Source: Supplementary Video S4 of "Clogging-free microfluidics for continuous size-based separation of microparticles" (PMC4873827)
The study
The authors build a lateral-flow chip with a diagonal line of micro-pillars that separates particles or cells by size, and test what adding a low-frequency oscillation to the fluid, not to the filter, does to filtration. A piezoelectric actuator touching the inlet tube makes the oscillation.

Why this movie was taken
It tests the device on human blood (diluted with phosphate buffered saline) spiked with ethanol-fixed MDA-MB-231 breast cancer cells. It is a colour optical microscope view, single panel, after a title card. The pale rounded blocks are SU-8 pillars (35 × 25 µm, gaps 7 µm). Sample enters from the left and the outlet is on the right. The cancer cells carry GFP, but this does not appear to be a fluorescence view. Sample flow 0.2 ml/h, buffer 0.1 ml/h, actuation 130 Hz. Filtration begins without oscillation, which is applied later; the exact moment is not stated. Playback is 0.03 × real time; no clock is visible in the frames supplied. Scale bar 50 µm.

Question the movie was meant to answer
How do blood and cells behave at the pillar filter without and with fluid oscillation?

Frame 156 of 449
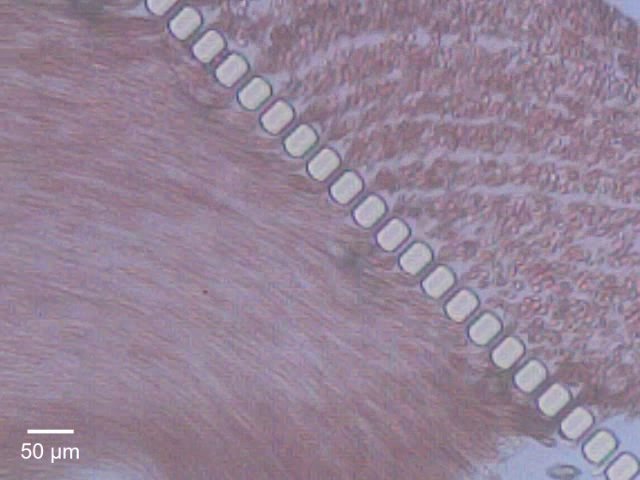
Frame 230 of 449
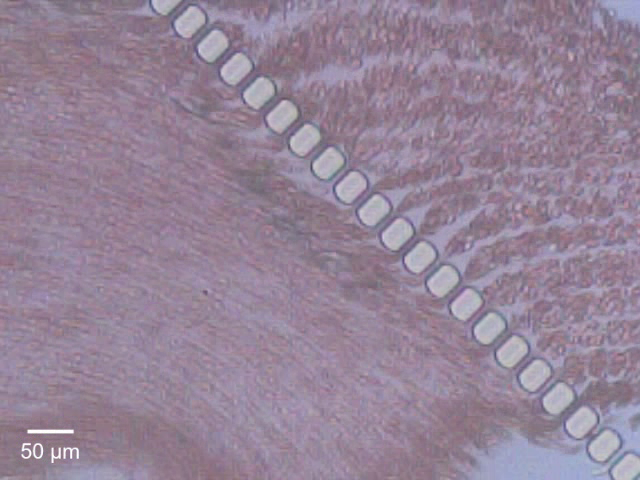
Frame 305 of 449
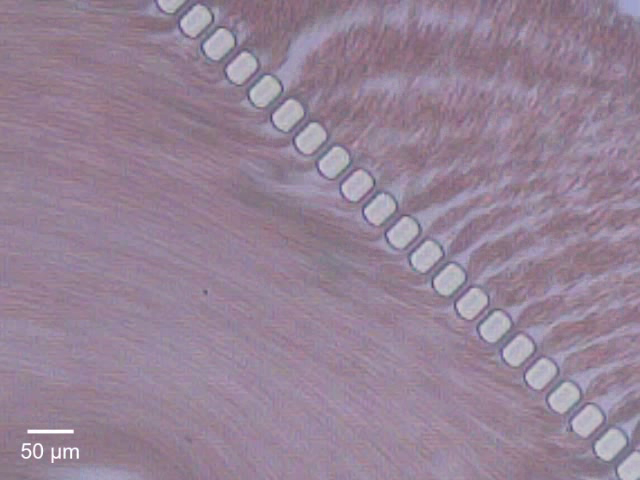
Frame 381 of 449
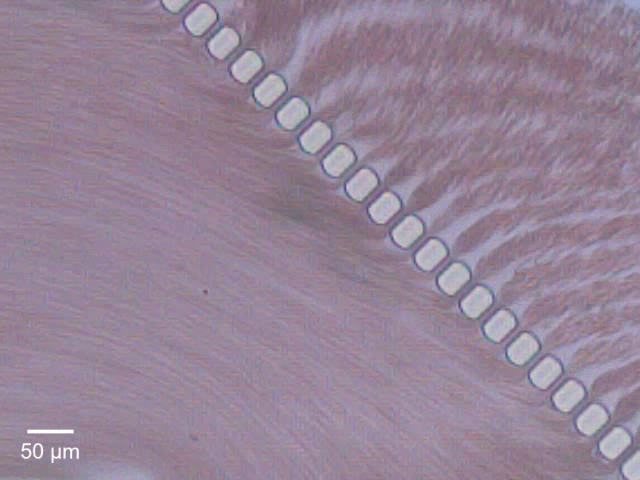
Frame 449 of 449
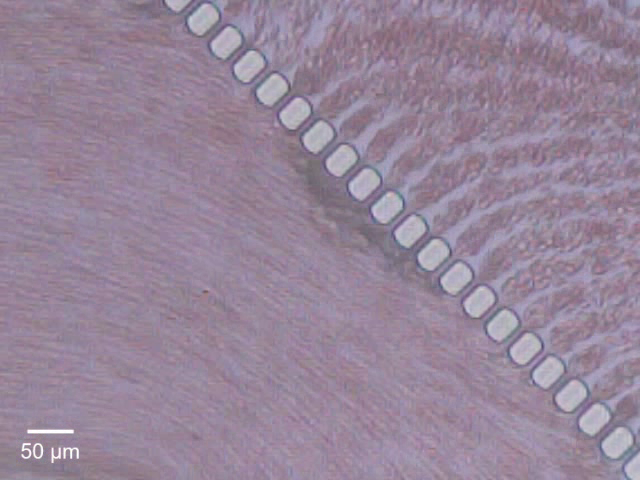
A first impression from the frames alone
Large bodies collect at one fixed place along the sieve instead of being swept toward the outlet. Seen: from about frame 193 the dark bodies gather against the same middle pillars at the end of each forward stroke (frames 218, 244, 308, 359, 410, 449). The group lengthens but stays there, and the lower pillars hold few dark bodies after about frame 244. The notes record earlier bodies creeping up the line from lower pillars. Inference: the place may be a convergence point, where along-line drift changes sign because suction onto the pillars, an unobstructed recoil and steady flow balance locally. For a filter meant to work continuously, that would keep contacts brief while storing the retained cells in a patch. Alternatively, arrival may simply outpace slow removal, or the patch may be a sticky aggregate.

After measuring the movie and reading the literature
Trapped cells hover mid-filter for a quarter second
Large cells held back by a sieve with shaken fluid stayed as one growing clump near the middle pillars for 27 of 31 shaking cycles, but that is only about a quarter of a second, the held-back side has no exit in this mode, and a special gathering point was not demonstrated.

What is not shown comes first. A place where drift along the sieve changes sign needs drift measured against position. I ran that test twice in this movie and it is inconclusive. Just above the patch, 8 of 9 moving usable cycle pairs late in the movie went down-line at the forward end, which favours the idea. The recoil end gives the opposite sign there, and below the patch the result does not differ from zero.

The patch itself is real. After registration to the pillars, it swings about 85 px along the line and 40 px off it every cycle, so it is not shading. At the forward end its median lies within one pillar pitch in 27 of 31 cycles, and at least 80% of dark signal lies in a five-pillar window in 24 of 31. Its dark mass roughly doubles. It is one patch in one recording, lasting about 0.24 s at 130 Hz, whereas the paper sieves for an hour. Its forward-end median moved down-line and then up-line, but the recoil end did not follow the first move, so net drift is unresolved.

"Swept toward the outlet" is not what the design does. In sieving mode the only outlet is beyond the pillars and the lower channel brings buffer in; retained cells leave when flow is redirected for retrieval.

Beads give the clearest comparison. In S1 they drift up-line in 7 of 8 windows and are still in the lowest, with pillars stationary. The paper's Fig. 6a and 6d show the outcome: after oscillation the pack lies further up the line and the lower pillars are bare. Emptied lower pillars therefore need only one-signed drift. S1 has a dense pack, wider gaps and faster flow, so it does not exclude convergence in blood. After sieving, cells in S6 and Figs 7c and S5a lie along the whole line, 38% of dark area in the window that holds 96% in late S4. This speaks against lasting storage in one patch, though alignment between movies is rough.

The simplest account is retention on a dead-end sieve: bodies recoil, return to nearly the same pillars, and arrivals exceed losses. Why the patch sits at the middle is untested, and so is what the bodies are; tens of leukocytes should arrive in this time and almost no new cancer cells (inference).

Fig. 7b already shows the patch. Focusing by oscillation at obstacles is known from a different device, PMC6362267. Dilute beads, longer recordings and varied buffer flow would decide it.

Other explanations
1. Convergence point where along-line drift changes sign, about 14%.
For: early up-line movement from lower pillars; 27 of 31 cycles within one pitch; sample and lower buffer have opposing components along the line. Just above the patch (s = -150) over frames 290-449, 8 of 9 moving usable cycle pairs went down-line (mean 7.2 ± 2.1 px, n = 10 usable of 19), and a second method gave +4 px [1, 12] at s = -140.
Against: below the patch (s = +45) only 5 of 8 usable pairs went up-line, -4.5 ± 3.9, not different from zero. At the recoil end the same upper place gives -7 px [-10, -4], the opposite sign. Over the full span no window of 14 has a down-line interval excluding zero, and 3 have an up-line one. Beads drift one way. After sieving 19 of 20 bins are occupied and 38% of dark area lies in the window, against 96% in late S4. The blood/buffer edge is near s = +250, far from the patch.

2. Sticky aggregate, about 8%.
For: S3 shows coagulated clots. Against: the patch leaves the pillars each cycle and its outline and clumps change. Mutual stickiness is not excluded.

3. Shading, stage drift or sampling artefact, about 3%. Against: pillar-registered, phase-matched, swings 85 px.

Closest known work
PMC4873827 (source, opened): same patch in Fig. 7b and emptied lower pillars with beads in Fig. 6d; neither position nor drift analysed.
PMC6362267 (opened, passages read; nearest other paper): oscillatory flow through opposed asymmetric traps focuses particles in a central area. Same: obstacle contact turns oscillation into net transport that can converge. Differs: purpose-built traps, no net liquid flow, no blood, and the focus was demonstrated.
PMC5529452 (opened, passages read): biased oscillation moves blood cells through funnels to a limiting pore where they oscillate while cross flow diverts them. Differs: position set by pore size; gaps here are equal.
PMC5890277 and PMC13186896: abstract openings only, not opened; cross-flow membrane clogging and oscillatory colloid deposition, other geometries.
Left as new: only a 31-cycle description of where one patch sits on an oblique single pillar row. Six searches found no paper describing that.

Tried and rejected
Single-cell tracking failed: most frames are motion-blurred and bodies overlap.
Red-minus-green colour separated bodies poorly; red-channel darkness was used.
My first reading, that the whole patch reverses drift in time, was narrowed: it holds at the forward end but not at the recoil end.
Position-resolved correlation recovered a synthetic 6 px shift (about 5-7 px read) but gave too few usable real pairs and some peaks at the search limit.
The first S4 pillar fit included the scale bar (redone); the first S6 pillar detection failed (redone). S6 and S4 positions are only roughly aligned.

